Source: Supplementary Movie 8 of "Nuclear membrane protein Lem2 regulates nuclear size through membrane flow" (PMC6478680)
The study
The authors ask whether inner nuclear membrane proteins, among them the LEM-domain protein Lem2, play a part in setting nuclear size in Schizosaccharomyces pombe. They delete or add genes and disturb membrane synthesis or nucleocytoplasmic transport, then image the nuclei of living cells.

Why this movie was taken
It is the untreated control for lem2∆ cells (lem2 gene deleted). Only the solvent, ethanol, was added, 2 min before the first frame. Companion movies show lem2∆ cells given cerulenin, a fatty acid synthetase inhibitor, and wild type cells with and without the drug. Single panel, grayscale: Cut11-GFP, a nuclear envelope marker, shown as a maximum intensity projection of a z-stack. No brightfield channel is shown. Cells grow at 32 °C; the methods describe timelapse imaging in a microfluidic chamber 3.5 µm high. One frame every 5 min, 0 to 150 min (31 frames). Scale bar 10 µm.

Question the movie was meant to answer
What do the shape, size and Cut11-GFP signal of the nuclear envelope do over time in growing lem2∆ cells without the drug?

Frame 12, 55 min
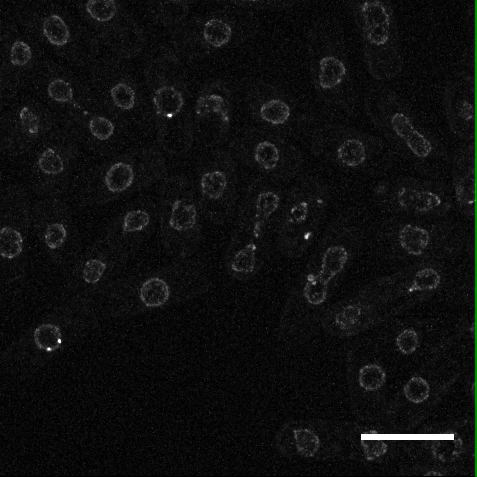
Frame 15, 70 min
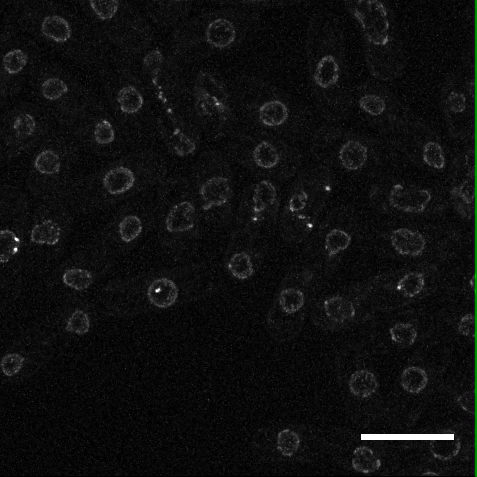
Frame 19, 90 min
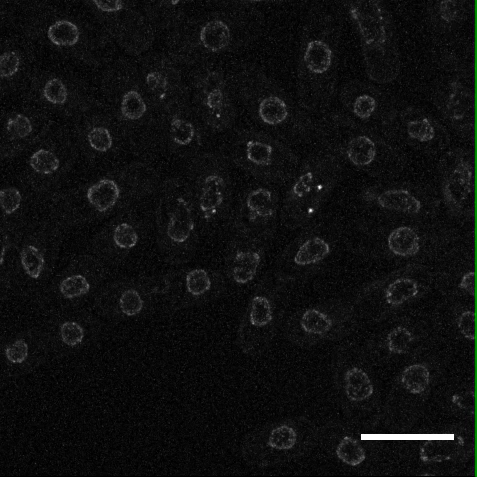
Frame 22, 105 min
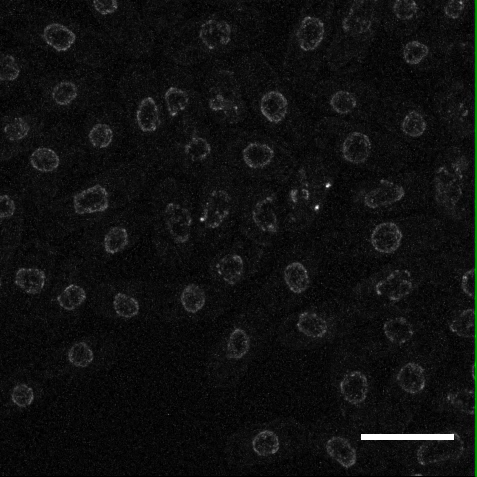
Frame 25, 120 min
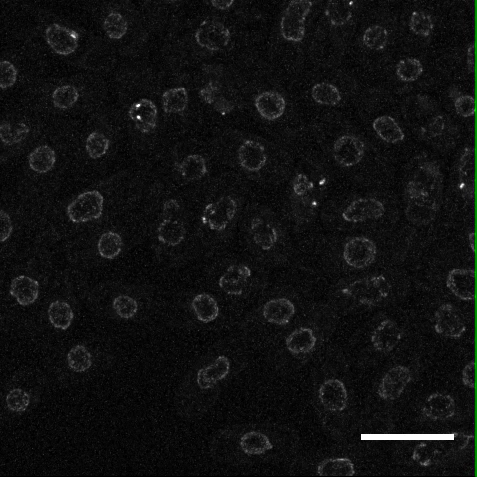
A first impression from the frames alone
Two extranuclear Cut11 dots keep a coordinated spacing for about 100 min, as if linked by a spindle. Seen: one bright body sits beside the collapsed nucleus from 10 min. At 50 min a faint second dot appears about 4 µm from it and brightens by 60 min. Rough distances from the contact sheets are 4 to 4.6 µm at 50 to 75 min, 3.4 to 3.9 µm at 80 to 85 min, and 2.4 to 2.9 µm at 90 to 125 min. Only one dot is seen at 130 min, the two are close at 135 min, and they are 2 to 3 µm apart at 140 to 150 min. From 60 to 100 min the axis of the pair hardly turns, while the ring beside it changes shape and position. Unconnected membrane fragments should wander independently. Known: Cut11 concentrates at spindle pole bodies in mitosis, and a pre-anaphase fission yeast spindle is about 2 to 3 µm long. Inference: these may be spindle pole bodies that left the ruptured envelope, took up Cut11 one after the other at mitotic entry, and are now held by a spindle outside the nucleus in a long arrest. Crowding in a small cell, or two shed NPC/membrane aggregates trapped in the same cytoplasm, could mimic this.

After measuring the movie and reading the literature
Two Cut11 dots outside one shrunken nucleus
In one lem2-deleted yeast cell without the drug, two bright nuclear-envelope-marker dots stay outside a collapsed nucleus for about 100 minutes, but their spacing nearly halves and nothing in this single-colour movie shows what they are or whether anything links them.

The tests that would decide this cannot be run here. An SPB marker, tubulin and 3D distances are absent, and no linked pair of known kind was long-lived enough to check the tracker. The evidence is one pair in one cell.

What is seen: a nucleus in the ethanol control partly collapses by 5 min, and a bright Cut11 body lies outside it from 10 min. At 50 min a second, faint dot appears about 4 µm away and the two become similar in brightness by 60-65 min. The pair remains to the end, apart from 130 min.

"Coordinated spacing" holds in part. The distance is 4.4-4.7 µm at 60-75 min, 2.4-2.9 µm at 90-125 min, and 1.4 µm at 135 min. Direction is steady at 60-100 min (SD 3.5°) and then turns. By step, the dots are steadier to each other than to the ring (0.34 against 0.50 and 0.67 µm); by total spread they are less steady (SD 0.88 against 0.47 and 0.57 µm).

Comparison gives a mixed answer. In drug-treated lem2∆ cells 3 of 11 persistent pairs have steps as small as this pair. Of the 8 wider than 2 µm only 1 does, and none lasts as long, which speaks against my reading. Several of those pairs share dots or neighbourhoods, and their identity is not known. An unbound walk with the pair's own steps covers as small a range 89% of the time; the late plateau is quiet against typical steps (P=0.006), in a window chosen afterwards. The 2 wild type movies measured gave no persistent pair.

What is inferred: envelope bodies are favoured (about 65%) because beads lie between ring and dot at 70 min, because 1 of 2 other examined cells has up to three dots with strands, and because Cut11 normally stays at SPBs only from prophase to mid-anaphase while one dot lasts 140 min. The dots seem to lie along one cell edge, which could hold the direction. SPBs outside the nucleus remain open (about 20%, plus 5% with a spindle). Equal brightness and a count of two favour them.

The source paper shows Cut11 bodies in drug-treated lem2∆ (Fig. 2d,e). What is left is one undrugged example. Its strain list names Sid4-mRFP strains for Movies 5-8; such a recording, if it exists, would settle the identity. Supplementary Fig. 3b was read only as a legend, as no calls remained.

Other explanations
(1) Spindle pole bodies (SPBs) outside the envelope, no working spindle: about 20%. For: two dots of equal brightness; A first, then B; their signal lies in the range of bright spots in frames containing mitotic nuclei, 2187-4936 (a list that includes this pair). Reviewed cut11 mutants fail to insert the daughter SPB and partly detach the mother SPB. Against: Cut11 is recruited to SPBs from prophase to mid-anaphase, whereas A lasts 140 min; in the 1 neighbouring mitotic nucleus followed, bright dots are seen for roughly 20-25 min before elongation at 50 min. A long arrest must be added. Brightness does not decide: bright spots have a median 3179 in Movie 7 and 3070 here, but those lists mix envelope spots, SPBs and loose dots.

(2) The same, joined by an extranuclear spindle (first reader): about 5%. For: direction SD 3.5° at 60-100 min; 2.4-2.9 µm plateau. Against: the pair shortens from 4.7 to 2.4 and to 1.4 µm; its steps fall inside the comparison range. No ridge of signal joins the dots, which is weak because Cut11 does not label microtubules.

(3) Artefact or another cause: about 10%. The dots are not noise (they persist through drift), but tilt hidden by projection could make part of the shortening, peaks reach 255 in some frames, and the dots might belong to different cells.

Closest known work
Nearest: PMC6478680, the source paper (opened in part). Same: lem2∆, Cut11-GFP bodies leaving the nucleus. Differs: reported with cerulenin; no dot spacing in what I read. Left as new: one example without drug, of unknown identity.
PMC7264229 (opened, passages only): lem2∆lnp1∆ cells with envelope rupture and vesicles distinct from the nucleus; single lem2∆ leaks in mitosis in 2 of 182 cells; Vps4 and Cmp7 lost from mitotic SPBs in lem2∆. Differs: mainly the double mutant, and Cut11 was not on the abnormal extended membranes.
PMC5981266 (review, opened, passages only): timing of Cut11 at SPBs; SPBs uninserted or partly detached in cut11 mutants. Differs: no lem2∆ dot pair in the passages read.
PMC11253665: title and abstract opening only.

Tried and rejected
The first tracker run failed on a function argument and was rewritten. A search for signal bridging the dots found no convincing ridge. Brightness was tried as an SPB test and dropped: the spot lists are mixed in identity. Movie 4 was searched for a repeat in only one cropped region, which is not a test. The plateau result (P=0.006) is reported but not relied on. My first version said shed dots are as bright and about as steady; both were too strong, since the comparison dots are not proven fragments, pairs overlap, and only 1 of 8 wider pairs is as steady.

